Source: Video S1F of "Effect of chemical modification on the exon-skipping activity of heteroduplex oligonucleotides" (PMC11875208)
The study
The authors test splice-switching oligonucleotides (SSOs) containing locked nucleic acid (LNA), either alone or annealed to complementary strands of different chemistry, and ask how strand design affects exon skipping and behaviour inside cells.

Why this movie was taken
It is the single-stranded comparison in a set of movies of different duplexes. HEK293 cells were transfected with 10 nM LNA-based SSO, without a complementary strand, using the cationic lipid Lipofectamine RNAiMAX. Green is 6-FAM attached to the SSO. Red (Alexa 647) marks the complementary strand in the companion movies; none was added here. Each frame is a single field merging phase contrast (grey) with green and red fluorescence; the Hoechst nuclear stain is not listed as part of the merge. Live imaging on a Keyence BZ-X700 at 20×, every 30 min from immediately after transfection to 24 h (49 frames). No clock is printed. Scale bar (cyan) 100 µm. The file is identified from file order and the absence of red signal.

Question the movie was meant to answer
Where, when and in how many cells is the labelled single-stranded SSO seen over 24 h?

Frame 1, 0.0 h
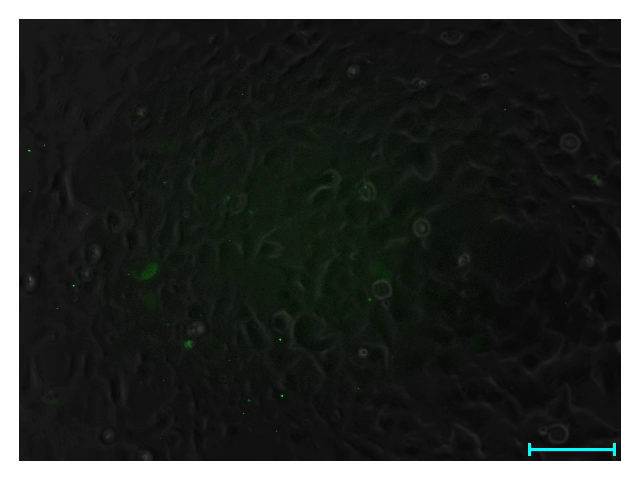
A near-confluent sheet of HEK293 cells has just been given an LNA splice-switching oligonucleotide packed with cationic lipid. The lipid binds the oligonucleotide's negatively charged backbone, and the resulting complexes stick to cell surfaces and are typically taken up by endocytosis. To work, the SSO must escape the endosome, reach the cytosol and enter the nucleus, where it base-pairs with pre-mRNA and masks splicing signals so that an exon is skipped. From other work, escape limits unassisted uptake but cationic lipid eases it (PMC10620785), and LNA strands placed in the cytosol move into nuclei within minutes (PMC6344898). The movie asks when, and in how many cells, a single strand makes that journey. It follows the 6-FAM tag, which dims in acidic compartments and cannot prove that the strand is intact or active.

At this point delivery has barely begun. Most cells show no distinct 6-FAM signal, and the sparse pinpoints scattered over the sheet are probably lipid complexes, though this view cannot tell bound from internalised ones. One smooth oval body, about 20 µm long, is filled with signal, with a few fainter patches elsewhere. It could be an early-loaded nucleus, but a leaky or autofluorescent dying cell is equally possible. The broad central haze is probably background from medium or illumination, not uptake.

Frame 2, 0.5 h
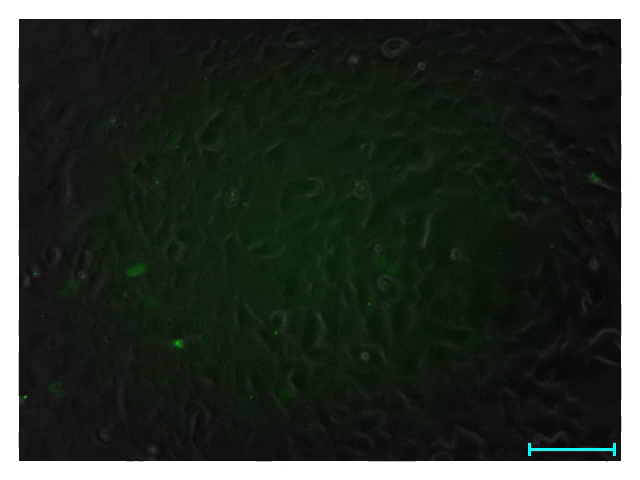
Delivery is still in its binding and early uptake phase: after half an hour most cells show no distinct 6-FAM signal. Many pinpoints are no longer where they were while others have appeared, as expected if lipid complexes are still settling, detaching or riding on moving cells, although 30 min between frames is too long to track each one. A compact cluster beside a small rounded body has brightened, probably as complexes gather on that cell or on debris.

The smooth, filled body persists but has become blunter, and several fainter nucleus-sized patches are visible, including one or two not evident before. These could be the first nuclei receiving released SSO, since free oligonucleotide moves into nuclei quickly, but without the Hoechst channel leaky or autofluorescent cells remain possible. The central haze has strengthened across cell borders, so it probably reflects medium or illumination and does not show sheet-wide uptake.

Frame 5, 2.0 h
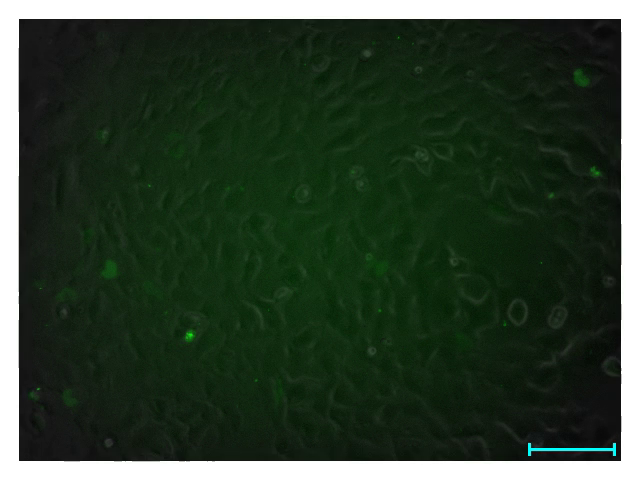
A cell that already holds diffuse 6-FAM label appears to be dividing. Its faint, nucleus-sized patch, seen at 0.5 h, fills a phase-bright rounded cell at 1.0 h; by 1.5 h that outline has opened and the label is spread along the cell, and at 2.0 h it is a long, narrow body. Total label hardly changes. Rounding and respreading would be hard for a corpse, so this faint signal probably marks SSO, or autofluorescence, in a living cell.

Most of the sheet still shows no distinct signal. The smooth, filled body has moved some 30 µm since 0.5 h, turning lobed without losing label, which likewise favours a living cell or its nucleus, though nuclear location is unproven. A second filled body, absent at 1.5 h, is distinct near the sheet's edge. SSO could have been released there within half an hour, but a labelled cell moving or settling into view would look the same.

The large cluster has gained signal and is clearly granular beside a rounded outline, as expected for complexes held on or inside one cell. The central haze rose, fell and rose again, supporting background rather than progressive uptake.

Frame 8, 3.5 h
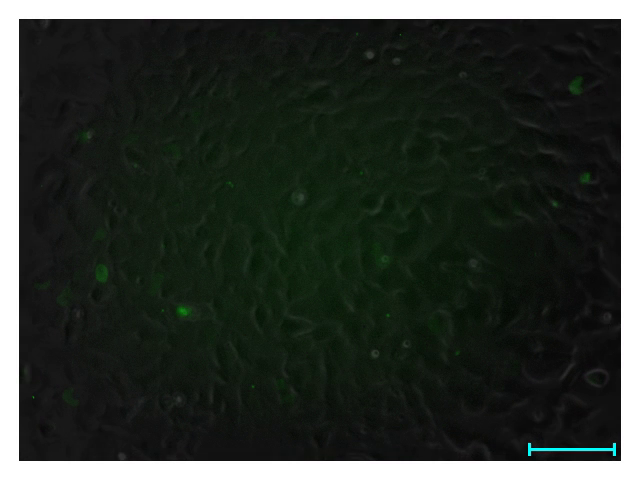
The labelled cell that rounded at 1.0 h has probably finished dividing: its single patch splits into two separate, nucleus-sized patches by 3.0–3.5 h. Their combined label stays close to the original load, as expected if the mother's SSO is shared between two daughter nuclei. The patches are faint, and autofluorescence would be shared in the same way.

New delivery has otherwise stalled, with most of the sheet still showing no distinct 6-FAM signal. The two bright filled bodies persist while changing shape: the first goes from lobed to a smooth oval, and the one near the sheet's edge becomes notched. Both changes fit label held in living cells, probably in nuclei, though without Hoechst that remains a guess.

The large complex-laden cluster travels about 30 µm, splits into two lumps by 3.0 h and looks softer at 3.5 h. Its carrier cell is probably moving and gathering complexes in endosomes or on its surface. The softening could be early release, but a change in height or focus would look similar, and no filled nucleus appears beside it.

Unlabelled rounded cells, including a paired outline, disappear as rounded forms, consistent with completed division and respreading. The central haze falls sharply at 3.5 h, again fitting background.

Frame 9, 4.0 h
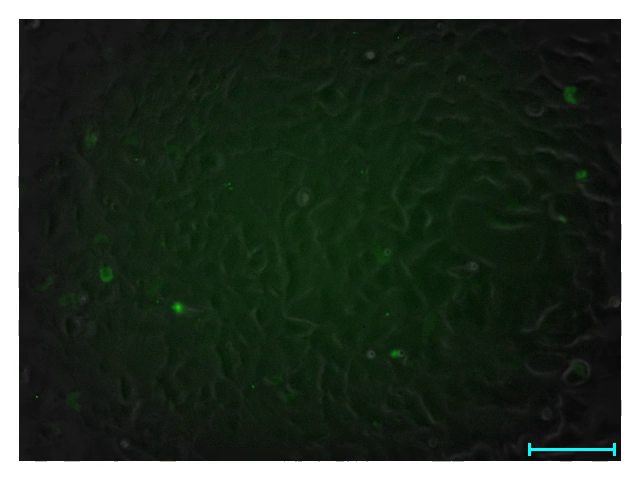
Delivery remains confined to a few cells, and the one clear addition looks like fresh cargo, not a newly filled nucleus. A compact clump about 10 µm across now sits against a small ringed body that was unlabelled at 3.5 h; complexes probably settled there or arrived on a moving cell or debris.

The large cluster has shifted only a few micrometres and is a single compact spot again, with no filled nucleus beside it. This weakens the suggestion that its softening at 3.5 h was early release.

The first filled body has become cup-shaped, and the one near the sheet's edge has moved over 10 µm and become more deeply notched. Both could be indented nuclei, but cytoplasmic SSO wrapped around an unlabelled nucleus would look similar, so nuclear location is less secure than earlier notes implied. A rounded cell near the sheet's edge now shows its faint internal patch more clearly; it may be dividing or detaching. The haze has risen again, as background.

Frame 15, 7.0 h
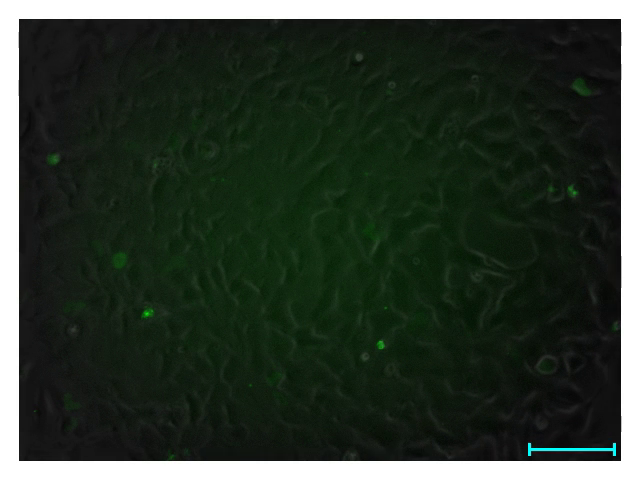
Over three more hours the labelled cells keep moving, and one of them gains label slowly; the sheet gains no clear new filled nuclei. The first filled cell's cup closes into a dark spot inside the label by 5.0 h, then its body turns and rounds into a nearly even disc under 20 µm across. A spot enclosed by label fits a nucleolus, since LNA strands injected into cells fill nuclei but stay out of nucleoli (PMC6344898). This favours a nucleus holding free SSO, unproven without Hoechst. The notched body draws out into a tapered, smooth one, which fits a living, crawling cell. The two probable daughters of the early division still hold faint, separate patches.

A compact body with a phase-bright edge shifts over 40 µm between 5.0 and 5.5 h, then nearly stops, so it is probably a loosely attached or dying cell. Its label is about 40% stronger than at 4.0 h under similar haze, so it is taking SSO up or unquenching it.

The large cluster travels about 35 µm and resolves into several lumps, with a faint process trailing behind it. A migrating cell probably carries the complexes on its surface or in endosomes. A central unlabelled rounded cell turns irregular at 5.5 h and is gone as a round form by 6.0 h, consistent with division and respreading.

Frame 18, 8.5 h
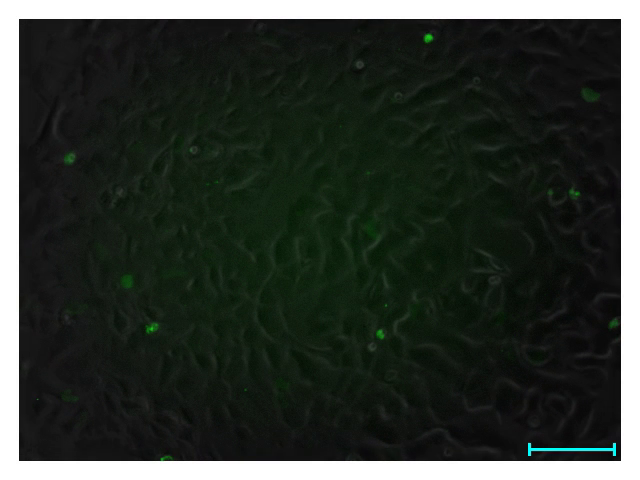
One faint new candidate for nuclear delivery appears inside the sheet. A nucleus-sized patch, indistinguishable from background at 7.5 h, is present at 8.0 h and holds at 8.5 h, though the haze does not rise. SSO may have been released and entered a nucleus within half an hour, which is fast enough from other work, but a weakly labelled cell flattening into focus would look the same.

The brightest newcomer, a compact body less than 15 µm across, first shows as a sliver at the field margin at 7.5 h and lies fully inside by 8.0 h. It was therefore carrying label when it arrived, probably as a motile, loosely attached or dying cell, and shouldn't be counted as fresh nuclear uptake.

The first filled cell moves about 25 µm, and its labelled body lengthens, indents and rounds again while staying nearly evenly filled. That fits free SSO retained in a deformable nucleus. The large complex cluster travels nearly 20 µm and stays granular, so much of this cargo probably remains in endosomes or on the surface.

The rounded cell with a faint internal patch loses its ring between 7.5 and 8.0 h, leaving a flatter, faint patch. This favours respreading, perhaps after mitosis, over the detachment considered at 4.0 h.

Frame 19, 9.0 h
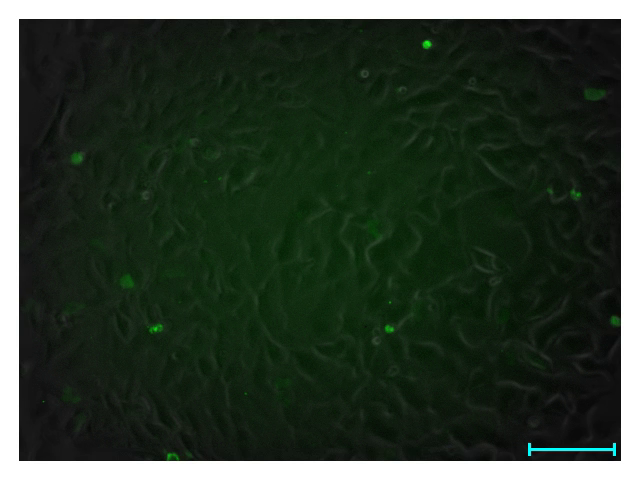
Delivery remains limited to the same few labelled cells: no new filled nucleus is evident at 9.0 h, and the stronger haze crosses cell borders, so it is again background, not uptake. The two evenly filled bodies within the sheet barely move but become more angular. Their nuclei, if that is where the SSO lies, may be deforming as crowded neighbours press and pull on their cells.

One granular, ringed body near the sheet's margin shifts about 8 µm and now looks smoother and more evenly filled. Its complexes may be releasing SSO, but a rotation or focus change is as likely, since similar softening at 3.5 h reversed. Other complex-laden bodies remain lumpy, as expected for cargo still in endosomes or on surfaces.

One compact cluster moves roughly 12 µm and its unlabelled rounded neighbour moves in a similar direction, probably as loosely attached cells or debris. Another body at the field margin carries label around a dark centre, suggesting surface or cytoplasmic cargo, not a filled nucleus.

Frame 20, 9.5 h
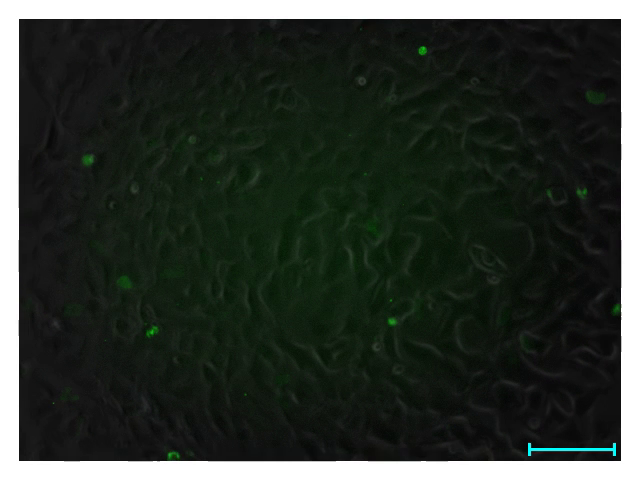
Delivery still hasn't spread: no new filled nucleus is evident at 9.5 h, while the faint patch first seen at 8.0 h persists. The haze weakens across cell borders as the labelled bodies dim only slightly, again marking it as background. The two filled bodies in the sheet have barely moved and have not rounded up again: the first keeps its blunt point and the one near the edge is still elongated, with an indented side. Their nuclei, if that is where the SSO lies, are probably still held out of shape by crowded neighbours.

The compact cluster shifts about 9 µm and its two lumps blend, while its unlabelled rounded neighbour moves the opposite way. This weakens the 9.0 h suggestion of linked movement; they are probably separate cells or debris. Rotation or focus could explain the blending as well as release. The body that softened at 9.0 h moves about 12 µm and stays fairly smooth, so release there remains possible, but it has no clear nuclear outline. Elsewhere, complexes remain lumpy, including two wedges near an unlabelled rounded outline, probably as trapped or surface-bound cargo.

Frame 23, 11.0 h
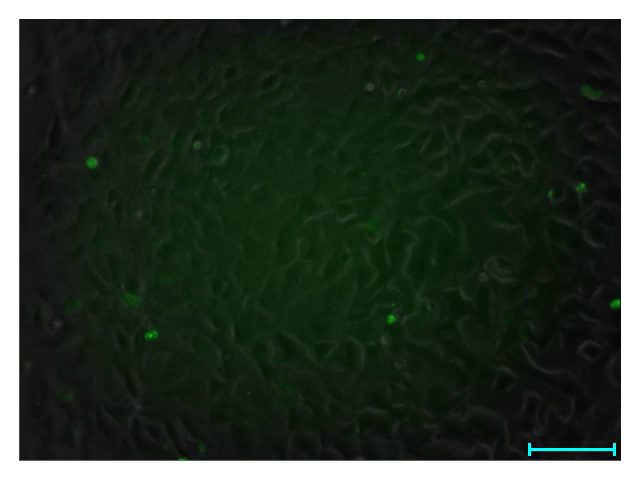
Delivery still reaches only a few cells: no new filled nucleus is evident by 11.0 h, while the haze weakens at 10.0 h and then strengthens across cell borders, as background.

The first filled cell moves about 20 µm. Its labelled body is a disc at 10.0 h, tilts into an oval by 10.5 h, and by 11.0 h is broader, blurrier and concave against a dark, unlabelled rounded outline. A neighbouring cell may be denting a nucleus that holds SSO, but a vacuole or unlabelled nucleus displacing cytoplasmic SSO would look the same, so the nuclear reading weakens again. The filled body near the sheet's edge lengthens, consistent with a deforming living cell.

The compact body that softened at 9.0 h loses its lumpy, phase-bright edge and is a smooth disc from 10.0 to 11.0 h. This is a step in a slow gain, not a sudden release: its label has roughly doubled since 5.5 h and keeps creeping up. Complexes may be collecting on it, or SSO may be leaving acidic endosomes where 6-FAM is dim, and a dying, permeable cell could also fill this way. The large complex cluster turns but stays granular, so its cargo is probably still trapped or surface-bound.

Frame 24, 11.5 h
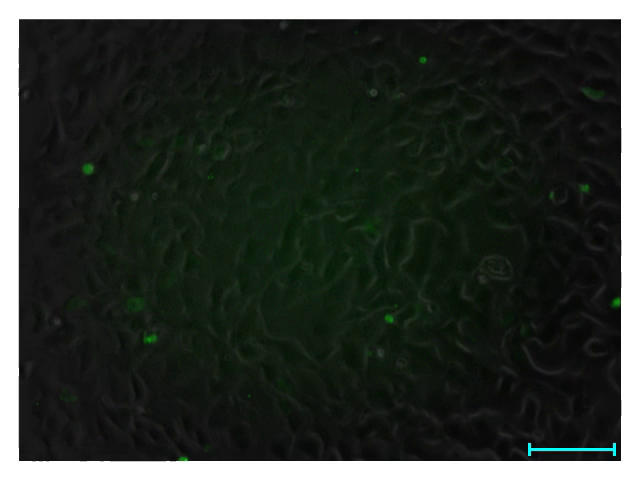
Delivery still reaches only a few cells: no new filled nucleus is evident at 11.5 h, and the haze has dropped across cell borders while the labelled bodies persist, again marking it as background.

The first filled cell loses the concavity seen at 11.0 h. Its labelled body is again a fairly uniform oval, shifted about 8 µm, and the dark rounded outline that pressed into it is no longer visible. This favours a nucleus holding free SSO that was briefly dented, over cytoplasmic label displaced by a lasting vacuole. It has not returned to its former state, however: compared with 10.5 h, under equal haze, the body covers about a third more area and its peak is about a quarter dimmer. The nucleus has probably flattened as its cell spread, with some loss of label or focus as well. The filled body near the sheet's edge flattens into a thinner, tapered shape, as a deforming cell might.

The smooth disc moves about 8 µm and stays evenly filled for a fourth frame, so its earlier change was not flicker, and it is slightly brighter than at 10.5 h; released SSO and a dying cell remain indistinguishable. The large cluster is still granular, and two pinpoints draw together, probably as cargo trapped in or stuck to cells.

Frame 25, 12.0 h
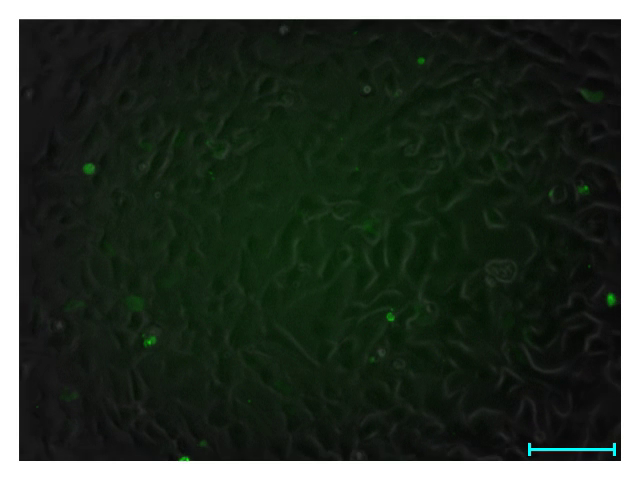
Halfway through the day, delivery is still limited to a few cells: no new filled nucleus is evident at 12.0 h. The haze has strengthened across cell borders without matching gains in the labelled bodies, so it is again background.

The first filled cell has barely moved and its labelled body stays a fairly even oval without the dent returning, which fits a recovered nucleus holding free SSO. The smooth disc also stays filled and nearly still. Beside a rounded outline, the large cluster breaks into distinct grains with a few small satellites, as expected for cargo in separate endosomes or on the surface; it shows no diffuse release.

A bright body at the field margin moves about 8 µm inward, so its label came with it. A single new pinpoint nearby is probably a complex that drifted in or came into focus. A large, unlabelled body with a textured interior shifts slightly with its small neighbour; it is probably a stressed or dying cell, and the missing label gives no evidence that SSO caused this.

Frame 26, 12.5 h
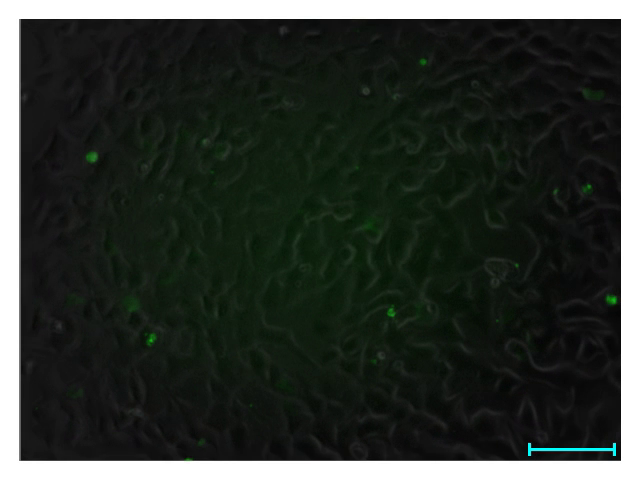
Delivery remains restricted to a few labelled cells, with no new filled nucleus evident at 12.5 h. The haze has dropped again across cell borders, as background.

The smooth disc moves about 14 µm after nearly stopping, and it stays compact and evenly filled. A small, loosely attached cell could hold SSO this way and still shift so far in half an hour. The first filled cell, now much fainter, moves only about 5 µm and keeps a nucleus-sized patch, as expected of a flattened nucleus retaining some SSO.

A small body in the middle of the sheet, already notched at 12.0 h, now carries its label in lumps around a dark centre. Its cargo is probably clustered on or near its surface, so an even look in such small bodies at other times is weak evidence of release. The large cluster turns slightly but stays granular, as trapped or surface-bound cargo would.

The large unlabelled textured body becomes angular, with one new pinpoint beside it. It may be collapsing or respreading, and the pinpoint is probably a complex that drifted in, so neither shows SSO toxicity.

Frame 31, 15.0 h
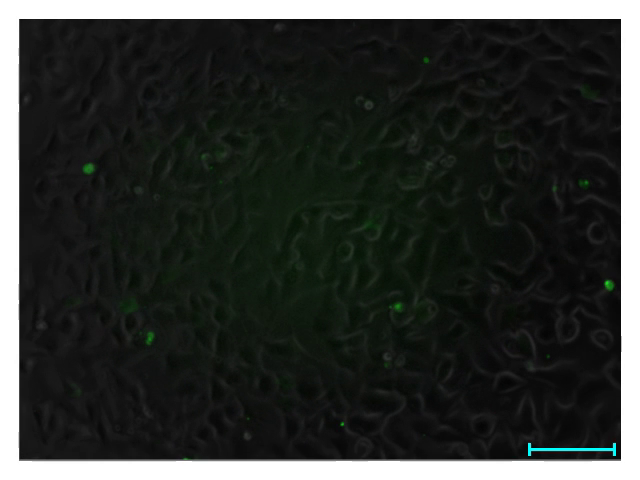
Delivery remains limited to a few cells, with no new filled nucleus by 15.0 h. The smooth disc drifts about 15 µm and keeps its compact, even label. The first filled cell hardly moves and stays a faint, nucleus-sized patch in which small dark spots come and go, as unlabelled nucleoli might. The filled body near the sheet's edge also grows fainter and patchier. Nuclear SSO in both cells may be leaking, diluting or losing fluorescence, but a thinner or defocused cell would look similar, and the haze falls too.

The small mid-sheet body changes from lumpy at 12.5–13.0 h to smooth from 14.0 h, and since its look has varied before, this is weak evidence of release. The large cluster stays lumpy, as trapped or surface-bound cargo would. The body at the field margin moves about 17 µm, mostly before 14.0 h, and rounds up.

The large textured body loses its outline after 14.0 h, leaving its small neighbour and no label. It probably respread or detached. Several unlabelled cells now show rounder outlines, and small rounded bodies gather elsewhere, perhaps from division or stress; neither is evidence of SSO toxicity.

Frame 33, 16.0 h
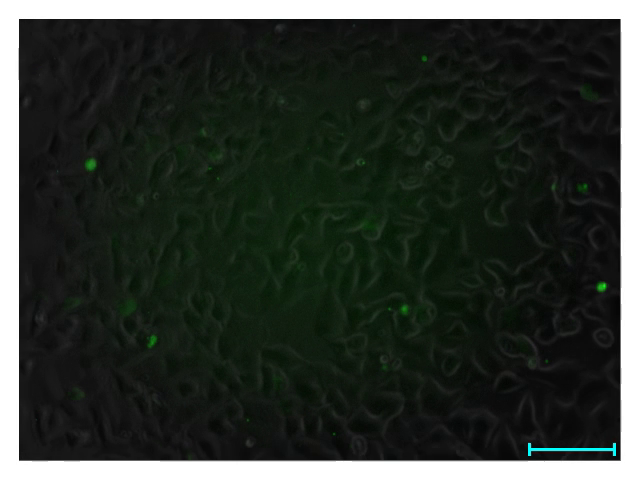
Delivery remains confined to a few cells, with no new filled nucleus by 16.0 h; the stronger haze crosses cell borders, as background. The smooth disc shifts only about 5 µm and stays compact and even, with its label still slowly rising. Several faint, nucleus-sized patches, including the first filled cell, persist almost in place, so they could mark cells holding less SSO, or in some cases autofluorescence. The large cluster turns but stays granular.

The small mid-sheet body moves about 8 µm while the pinpoint beside it hardly moves, roughly doubling the gap. That pinpoint is therefore probably separate cargo stuck to another cell, not a grain the body is shedding. The body stays smooth, still weak evidence of release.

A small ringed body appears by 15.5 h next to a pinpoint already present at 15.0 h and remains beside it. One of two small rounded bodies nearby disappears over the same half hour and may be what drifted there. This looks like debris or a dying cell meeting a lipid complex, not productive uptake.

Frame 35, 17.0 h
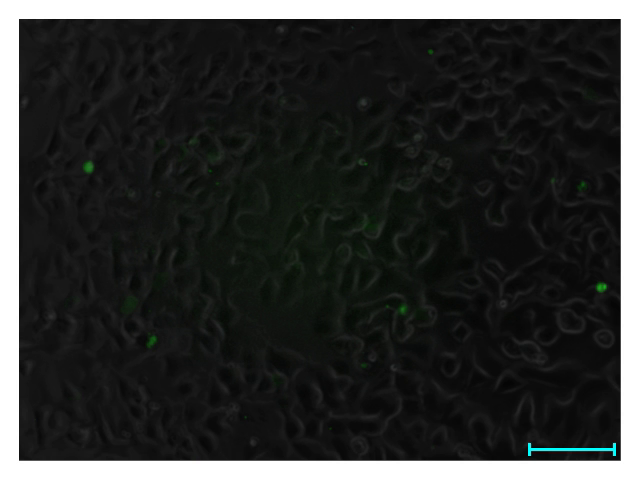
Delivery still reaches only a few cells, with no new filled nucleus by 17.0 h. Between 16.5 and 17.0 h several faint patches, including the first filled cell and the filled body near the sheet's edge, fade together as the haze drops. Separate cells are unlikely to lose SSO in the same half hour, so the cause of this step is probably lower illumination, background or focus, whatever slower loss may also be under way. The smooth disc dims a little too, but shifts only about 3 µm and stays compact and even, and the large cluster stays lumpy.

The pinpoint within the small ringed body's outline at 16.0 h moves to its rim and then just outside it, about 5 µm from its centre. This suggests a complex stuck to the surface, not swallowed. Two small rounded bodies lower in the sheet separate after 16.5 h, and a labelled patch moves in the same direction as one, roughly 20 µm, probably as attached cargo. A central rounded cell becomes smaller and less regular, perhaps dividing or respreading.

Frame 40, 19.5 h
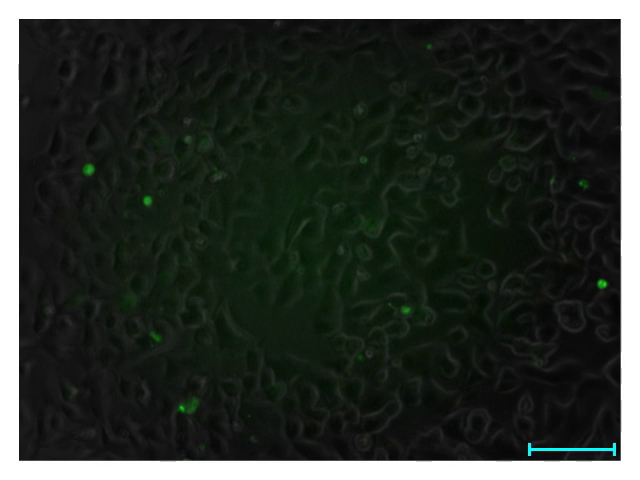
Delivery gains two newly labelled bodies inside the sheet. The first is a large body low in the sheet: where only an unlabelled rounded outline was visible at 18.0 h, granular and diffuse label sits at 18.5 h, beside tapered cell processes. Label at the nearby field margin stays there at 18.5 and 19.0 h, so it is separate. A cell may have gathered complexes or unquenched them within half an hour, or a loose, loaded cell may have landed; its label is higher again by 19.5 h.

The second candidate is smaller. A phase-bright body about 10 µm across has probably drifted over this part of the sheet since 15.0 h and sat near its present place from 17.5 h. It holds faint label at 18.5–19.0 h and is bright and compact by 19.5 h, its label more than doubling in the last half hour. Label already held could not do this by concentration alone; uptake or unquenching in a small, perhaps dying cell or fragment is more likely than nuclear delivery in a healthy one.

The faint patches that faded at 17.0 h return from 18.0 h as the haze rises, including the first filled cell, so that step was not loss of SSO. The smooth disc stays compact and nearly still. At the small ringed body, label now overlaps the ring, so the 17.0 h surface-only reading is less secure.

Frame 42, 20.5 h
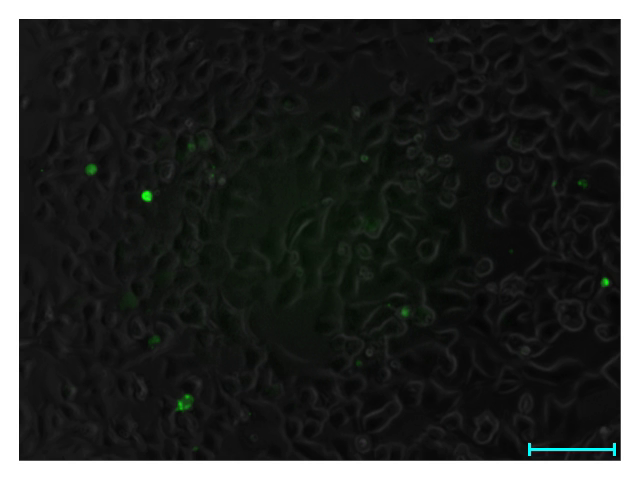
Both late-labelled bodies are accumulating signal. The small one inside the sheet has become one of the brightest in the field: over the hour it moves only about 6 µm, its label almost triples, and it widens from about 9 to between 11 and 13 µm, even though the haze and several other bodies dim. Its label is uneven at 20.0 h, then nearly fills it at 20.5 h. Rounding up around a fixed load would not raise the total, so this body is taking up SSO or unquenching 6-FAM as SSO leaves packed, acidic endosomes. A dying cell whose membrane lets label in would look the same, and no nucleus can be identified.

The large labelled body low in the sheet turns from partly smooth to several distinct lumps while its total label rises by about half. Lumps fit complexes in endosomes or on the surface, so this gain is probably more cargo or brighter cargo, not SSO reaching a nucleus.

The gain stays local. The haze drops mainly by 20.5 h, and the faint patches of the first filled cell and others fade with it, which needn't mean SSO loss.

